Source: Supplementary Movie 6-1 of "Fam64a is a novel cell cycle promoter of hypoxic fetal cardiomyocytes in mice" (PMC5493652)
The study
The authors isolate cells from the heart ventricles of fetal mice, culture them under low (2–3%) or high (21%) oxygen, and test what Fam64a does in cardiomyocyte proliferation. The cultures also contain some non-cardiomyocytes, mostly fibroblasts.

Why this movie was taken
To follow tagged Fam64a in living fibroblasts, for comparison with similar movies of cardiomyocytes. The cells are from embryonic day 15 and were transduced with a baculovirus carrying wild-type Fam64a fused to GFP. Single panel: phase contrast (grey) merged with Fam64a-GFP (green); a companion file shows the GFP channel alone. A white arrow in the first frame points to a cell with green signal. The clock is in hours:minutes, from -1:17 to 1:50, with zero set to the first panel of the matching paper figure; 18 frames, so about 11 min apart. Scale bar 30 µm. The oxygen condition is not stated for this movie; the overexpression experiments were generally done under high oxygen.

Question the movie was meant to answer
How does the Fam64a-GFP signal in a fibroblast behave over time in relation to cell division?

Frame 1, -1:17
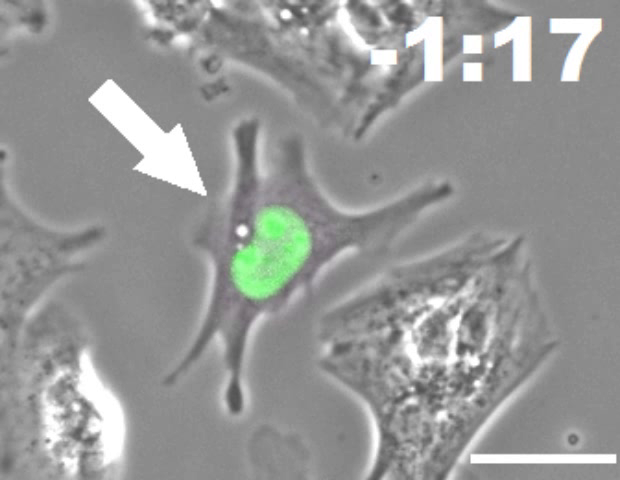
The arrowed fibroblast is in interphase and holds its Fam64a-GFP almost entirely in the nucleus. It lies flat on the dish with several attached processes, and the labelled nucleus is a single, smooth-edged kidney shape about 20 µm long, with no rounding of the cell and no condensed chromosomes. The cytoplasm shows little signal, so the fusion protein is efficiently imported or retained by nuclear binding partners. A few rounder patches inside the nucleus are brighter, and the clearest of them coincides with a compact body that is dark in phase contrast, as nucleoli are, so Fam64a is probably concentrated in or around nucleoli. The surrounding cells show no GFP, presumably because they were not transduced or express too little.

In other proliferating cells, Fam64a (also called PIMREG or CATS) accumulates through S and G2 phase into mitosis [PMC5356563] and is targeted for destruction in each cycle by the anaphase-promoting complex, the ubiquitin ligase that drives mitotic exit [PMC9118685]. Here the virus supplies the gene, so changes in GFP should mostly report where the protein goes and how long it lasts, rather than the cell's own Fam64a transcription. The test is whether this fibroblast divides, and whether its Fam64a then disperses, binds chromosomes or disappears. Strong nuclear signal would fit G2, but one frame cannot establish the phase.

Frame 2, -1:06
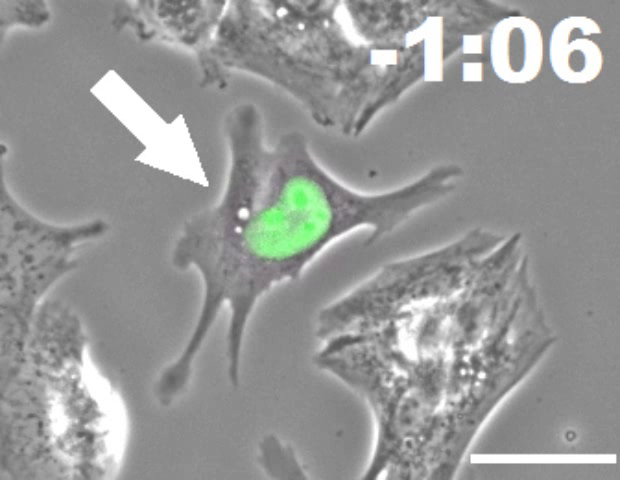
The fibroblast is still in interphase, and it is crawling and reshaping rather than preparing visibly for division. It spreads a thin, rounded lamella from its left flank, widens the upper process and the tip of the right one, and draws in the lower middle process by roughly 4–5 µm. Such protrusion and retraction usually reflects actin polymerisation at the spreading edges and myosin-driven contraction where adhesions release. The nucleus shifts about 7 µm toward the upper right and turns slightly, well beyond the small drift of the field, so this is true nuclear movement, probably from cytoskeletal pulling or pushing on the envelope.

Fam64a-GFP travels with the nucleus and stays confined by a smooth boundary, which argues that the envelope is intact. The brighter patches persist as compact, rounded spots and the main ones again sit on phase-dark bodies, supporting the nucleolar reading without proving it. The signal is too near saturation to judge small changes in protein level. Continued spreading makes mitotic rounding unlikely to have begun, though G2 remains possible.

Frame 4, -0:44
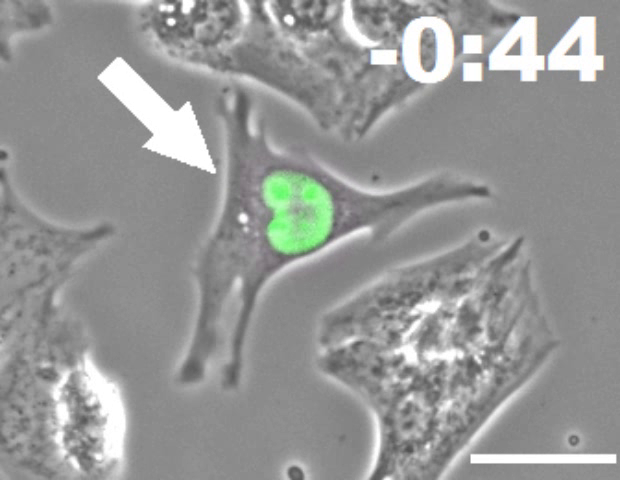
The fibroblast remains in interphase and keeps remodelling its attachments. The left lamella has merged into a smooth, inward-curving edge strung between the upper and lower processes, a shape typical of a contractile actin cortex under tension between adhesions. The right process advances about 6 µm. The upper process broadens as it nears the neighbouring cell, then narrows, perhaps because that contact halted its spreading.

The nucleus swings from oblique to nearly upright and becomes more compact, mostly in the first half of the interval, then holds. Its notch faces the widest part of the cytoplasm; the centrosome and Golgi often occupy such a notch, but neither is labelled here.

Fam64a-GFP remains nuclear, with no release into the cytoplasm, but it is distributed less evenly: by -0:55 the middle of the nucleus has become poor in Fam64a while the rim and the round bodies stay bright, a contrast that display processing may exaggerate. The two clearest bodies coincide with compact phase-dark spots, which strengthens the nucleolar interpretation. Since nucleoli normally disassemble by late prophase, their persistence, with a sharp nuclear boundary and a flat cell, argues against advanced mitotic entry.

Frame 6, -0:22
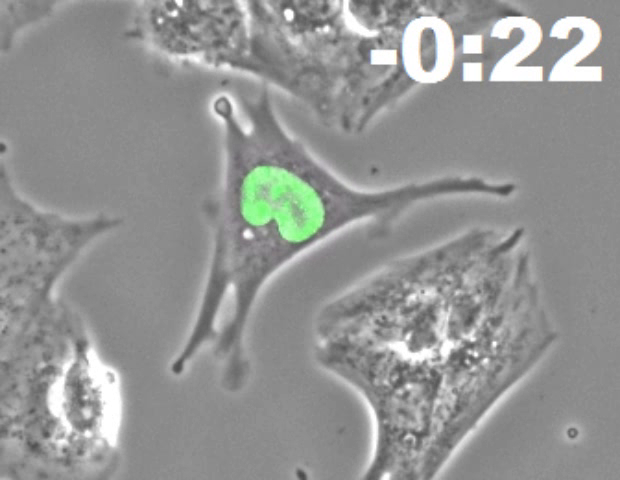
The fibroblast is in late G2 or perhaps early prophase, because its nucleoli are fading while Fam64a-GFP is rearranged inside the nucleus. Of the two compact phase-dark bodies still distinct at -0:33, one is gone by -0:22 and the other, beside the notch, is paler. Fam64a-poor zones widen in the interior at the same time. In other vertebrate cells, pre-rRNA processing factors leave nucleolar chromatin in the earliest prophase [PMC8823707], so this could be the start of mitotic entry. Nuclear rotation through the focal plane could also hide a nucleolus, although the nuclear edge stays crisp in phase contrast. Display saturation cannot explain it, since the bodies fade in phase contrast too. The Fam64a signal still ends at a sharp nuclear border, so there is no sign of envelope breakdown or protein loss.

The nucleus turns counterclockwise by roughly 50° and moves about 3 µm leftward, probably driven by dynein on microtubules or by actomyosin forces on the envelope; in other cells dynein is recruited to nuclear pores in G2 [PMC2850381]. Adhesions are also being reassigned: one upper branch rounds into a bright bead as it apparently detaches, while its sister reaches the neighbour's edge. The lower-left process tapers as the right one thins and extends about 5 µm. The cell itself is still flat, with no mitotic rounding.

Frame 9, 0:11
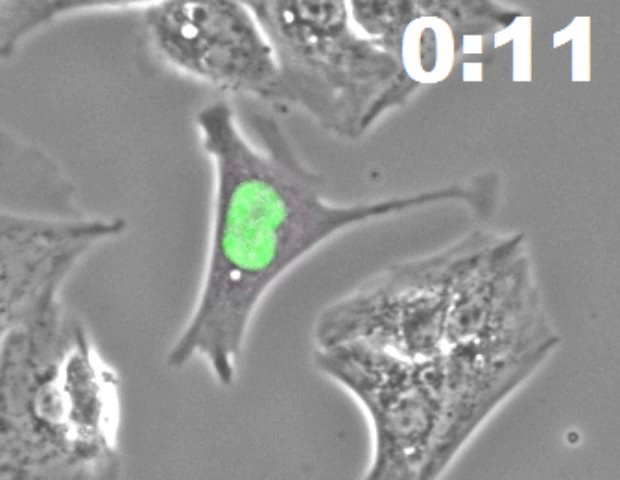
The fibroblast is probably in prophase, although it stays flat and its nuclear envelope still holds Fam64a-GFP in. The last pale nucleolus ceases to be distinct, and by 0:11 the nucleus has a mottled texture in phase contrast with no compact body left, as expected if chromatin is condensing; without a DNA marker this remains an inference. The Fam64a-poor interior persists to 0:00 and then fills in, leaving a more even signal that is strongest toward the two ends of the nucleus. The small spots that stand out over it in the merged view are phase-dark mottling and not new Fam64a foci.

The nucleus also rotates within the cytoplasm. The notch swings counterclockwise by roughly 100°, almost all of it between -0:11 and 0:00, ending toward the right process, while the nucleus shifts about 7 µm down and left. A phase-bright granule, probably a vesicle or lipid droplet, stays beside the nucleus's lower side instead of turning with it, so the nucleus is turning relative to its surroundings, probably under microtubule-motor or actomyosin forces. The notch then becomes shallower, through envelope deformation or tilt.

The beaded upper tip re-spreads into a flat foot, so it had not permanently released. The right process withdraws, then fans out at its tip, while a short-lived side protrusion collapses. Adhesion turnover therefore continues, with no mitotic rounding yet.

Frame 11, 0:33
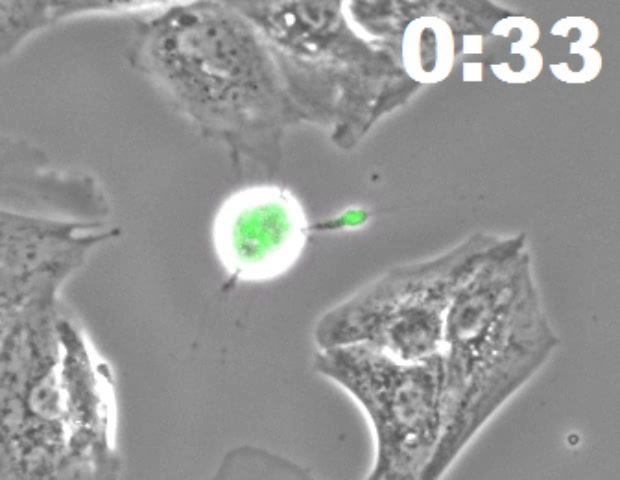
The fibroblast has entered mitosis. Its nuclear envelope became permeable by 0:22, when Fam64a-GFP lost its sharp nuclear border and spread through the whole cell, even into the tip of the right process. The lower brightness at that time reflects dilution into the cytoplasm: summed over the cell, the signal stays close to its earlier total, at least within the limits of a display that was saturated before. CDK1 activity probably drove both envelope breakdown and adhesion release.

The cell body shrank to a triangle trailing thin retraction fibres, then rounded by 0:33 as, probably, cortical myosin tension and osmotic pressure rose. The smooth outline without blebs favours mitosis over apoptosis. Fam64a-GFP is still abundant at 0:33. It fills the rounded cell out to its edge, apart from a small darker pocket, and is concentrated in a bead of cytoplasm on the right fibre.

At 0:22 the signal is somewhat brighter over dark clumps in the middle of the cell that may be condensed chromosomes. That could mean partial chromosome association or simply a thicker cell centre, and no chromosome-shaped label stands out once the cell is round.

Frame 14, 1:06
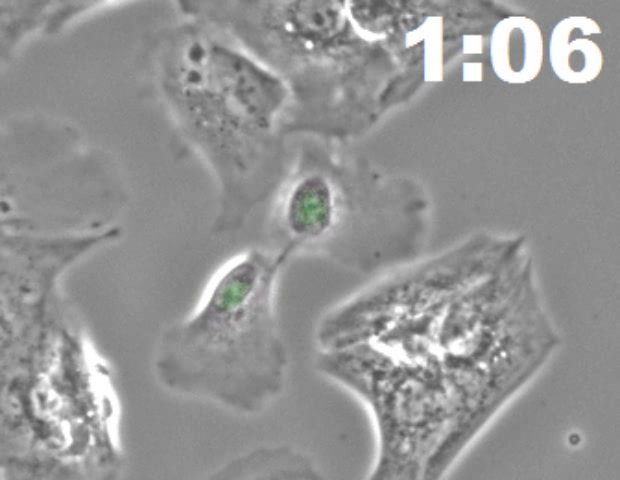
The fibroblast divides in two, and its Fam64a-GFP, intact through furrowing, falls steeply as the daughters leave mitosis. By 0:44 a cleavage furrow, presumably closed by an actomyosin ring, separates two rounded lobes that together still carry about as much Fam64a-GFP as the mother did. By 0:55 the daughters are re-spreading and only about a quarter remains, mostly as a compact bright patch in each daughter with a weak trace near the connection between them. By 1:06 less than a tenth is left. Each daughter now has one distinct nucleus, so the chromosomes have presumably been shared out, and both have broad lamellae joined by a thin thread that is probably the midbody bridge, so abscission may be unfinished.

The remaining signal at 1:06 sits over the middle of each nucleus, and the cytoplasm is dark. Flattening and sharing between daughters explain little of the fall, because the mother's protein was still plainly visible when it was spread through a flat cell at 0:22. Net loss is therefore likely, and the timing fits degradation by the APC/C, which targets this protein in other cells [PMC9118685], though this movie does not test it. The labelled right-hand remnant also lost its GFP by 0:55, through destruction or drainage as the upper daughter spread over it.

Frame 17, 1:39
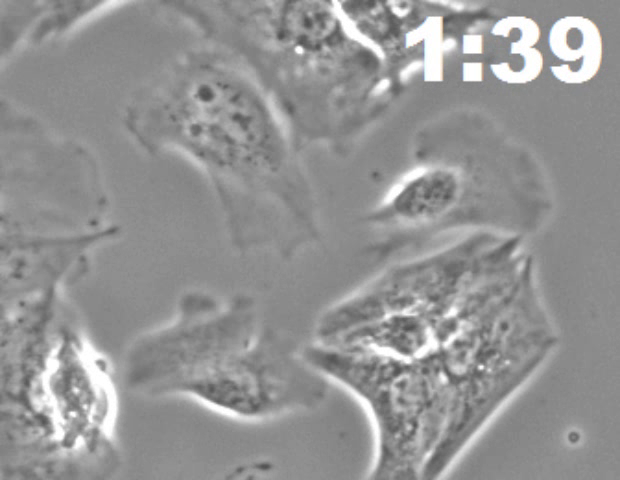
The two daughters separate and enter early G1 with almost no Fam64a left. The thread joining them is gone by 1:17, and they crawl roughly 20–25 µm each in divergent directions, so abscission is probably complete, perhaps helped by their pulling apart. The upper daughter leads with a broad, probably actin-driven lamella and drags a narrow tail, while the lower one repolarises, its lamella ending up on the side facing where its sister had been. Their nuclei now show mottled interiors, consistent with decondensing chromatin and re-forming nucleoli.

Fam64a-GFP is down to a residue at 1:17, below about 5% of the 1:06 signal in each daughter but still confined to the nuclear region, while unlabelled neighbours show none. The lower daughter's signal rises to nearly a fifth of its 1:06 level at 1:28, when its cell body is compact and bright-edged, and falls back to a few per cent or less by 1:39 as it flattens, so this flicker probably reflects thickness or focus more than new protein. Slow re-import now looks unlikely, because neither nucleus refills. Bleaching is also a poor explanation, since the mother stayed bright for over an hour of imaging. Continued proteolysis, probably by APC/C-Cdh1, which remains active in G1 in other cells, could outpace new synthesis from the viral gene.

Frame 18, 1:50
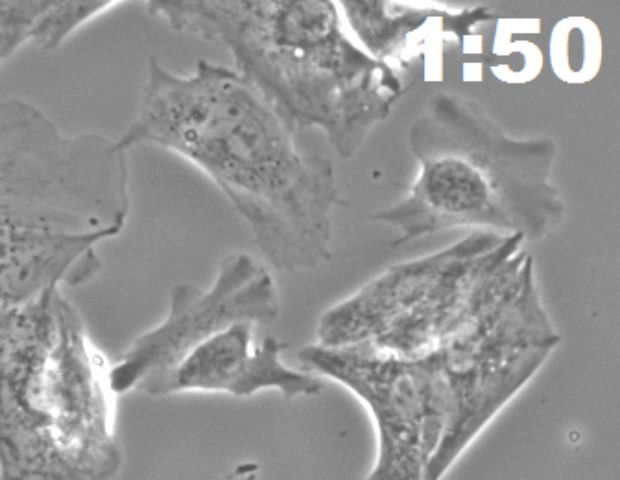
The two daughters keep spreading in early G1, and neither rebuilds its Fam64a. The upper daughter's nucleus changes from a narrow, angular shape to a larger, nearly round one, while the halo along its rear shrinks. This fits flattening of the cell body, perhaps with nuclear growth through import. Its smooth lamella breaks into angular lobes with thick ridges, probably actin-rich ruffles, and its tail splits into short spikes. The lower daughter extends its lamella toward its sister and thickens the tip beside its left neighbour, while its opposite side collapses into a ragged process, so its polarity is not yet settled.

Fam64a-GFP stays at a barely measurable nuclear residue, 2% or less of the 1:06 signal in each daughter, although both nuclei are clearly outlined, making focus a weak explanation. In this one fibroblast, the protein was nuclear before division, dispersed at envelope breakdown, persisted undiminished through furrowing and then almost disappeared within about half an hour. That fits destruction at mitotic exit, probably by APC/C, but proof would need blocking degradation.

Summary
This transduced fibroblast keeps Fam64a-GFP in its nucleus until mitosis, mixes it into the cytoplasm at envelope breakdown, keeps nearly all of it through furrowing, and loses it as its daughters leave mitosis. From -1:17 to 0:11 the cell stays flat and motile, turning over its adhesions while its nucleus moves and rotates. Fam64a is concentrated at phase-dark bodies, probably nucleoli, until -0:33; these fade from -0:22, and by 0:11 the mottled nucleus is probably in prophase, with its envelope still intact. By 0:22 Fam64a fills the cell, and by 0:33 the cell has rounded. A furrow divides it by 0:44, with both lobes still fully labelled. The daughters re-spread from 0:55, when about a quarter of the signal remains. At 1:06 less than a tenth is left, over their nuclei, and from 1:17 only a barely measurable nuclear residue persists to 1:50, apart from a brief rise in the lower daughter at 1:28. APC/C-driven degradation, reported for this protein in other cells [PMC9118685], would explain the timing. Because the virus supplies the gene, loss probably reflects protein turnover more than transcription.

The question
Fam64a-GFP is abundant and nuclear before division (-1:17 to 0:11), cell-wide in mitosis (0:22 to 0:33), undiminished during furrowing (0:44), and lost during mitotic exit (between 0:44 and 1:17), with no lasting recovery by 1:50. In the companion cardiomyocyte movie the signal falls to under a fifth before a furrow appears and is gone soon afterwards, so this fibroblast loses the protein at a later stage of division, as the authors also report. The movie answers clearly for localisation and the order of events in this one fibroblast, but only partly overall. Near-saturated signal hides any rise before mitosis, without a DNA marker chromosome binding cannot be judged, and 11-minute sampling leaves the onset of loss approximate. Degradation is inferred rather than tested, and recovery later in the next cycle lies beyond the movie. One tagged, overexpressed protein cannot show how endogenous Fam64a behaves or whether division requires it.

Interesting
The nucleus rotates repeatedly before division, including roughly 100° between -0:11 and 0:00, just as its nucleoli fade. Rotation is fairly certain. A link to mitosis is speculative: dynein is recruited to nuclear pores in G2 in other cells [PMC2850381], but migrating fibroblasts also rotate nuclei. Labelling centrosomes and DNA, inhibiting dynein, and comparing cells that do not divide would test it.

The last substantial Fam64a lies in patches over both daughter nuclei at 1:06, while their cytoplasm is dark. A chromatin-bound fraction might resist destruction, or re-import might concentrate surviving protein. The location is fairly sure, the cause is not. A histone marker, photoconvertible Fam64a, APC/C inhibition and a mutant lacking degradation signals could separate these.

An upper neighbour, still above the mother at 0:11, reaches down beside the upper daughter to where the mother's nucleus had been by 1:06, and covers part of her former area at 1:50. Mitotic retraction may relieve contact inhibition, or the neighbour may simply have been migrating. The movement is clear, the cause a guess. Tracking neighbours of many dividing cells, or laser-detaching a non-dividing cell, would test this.

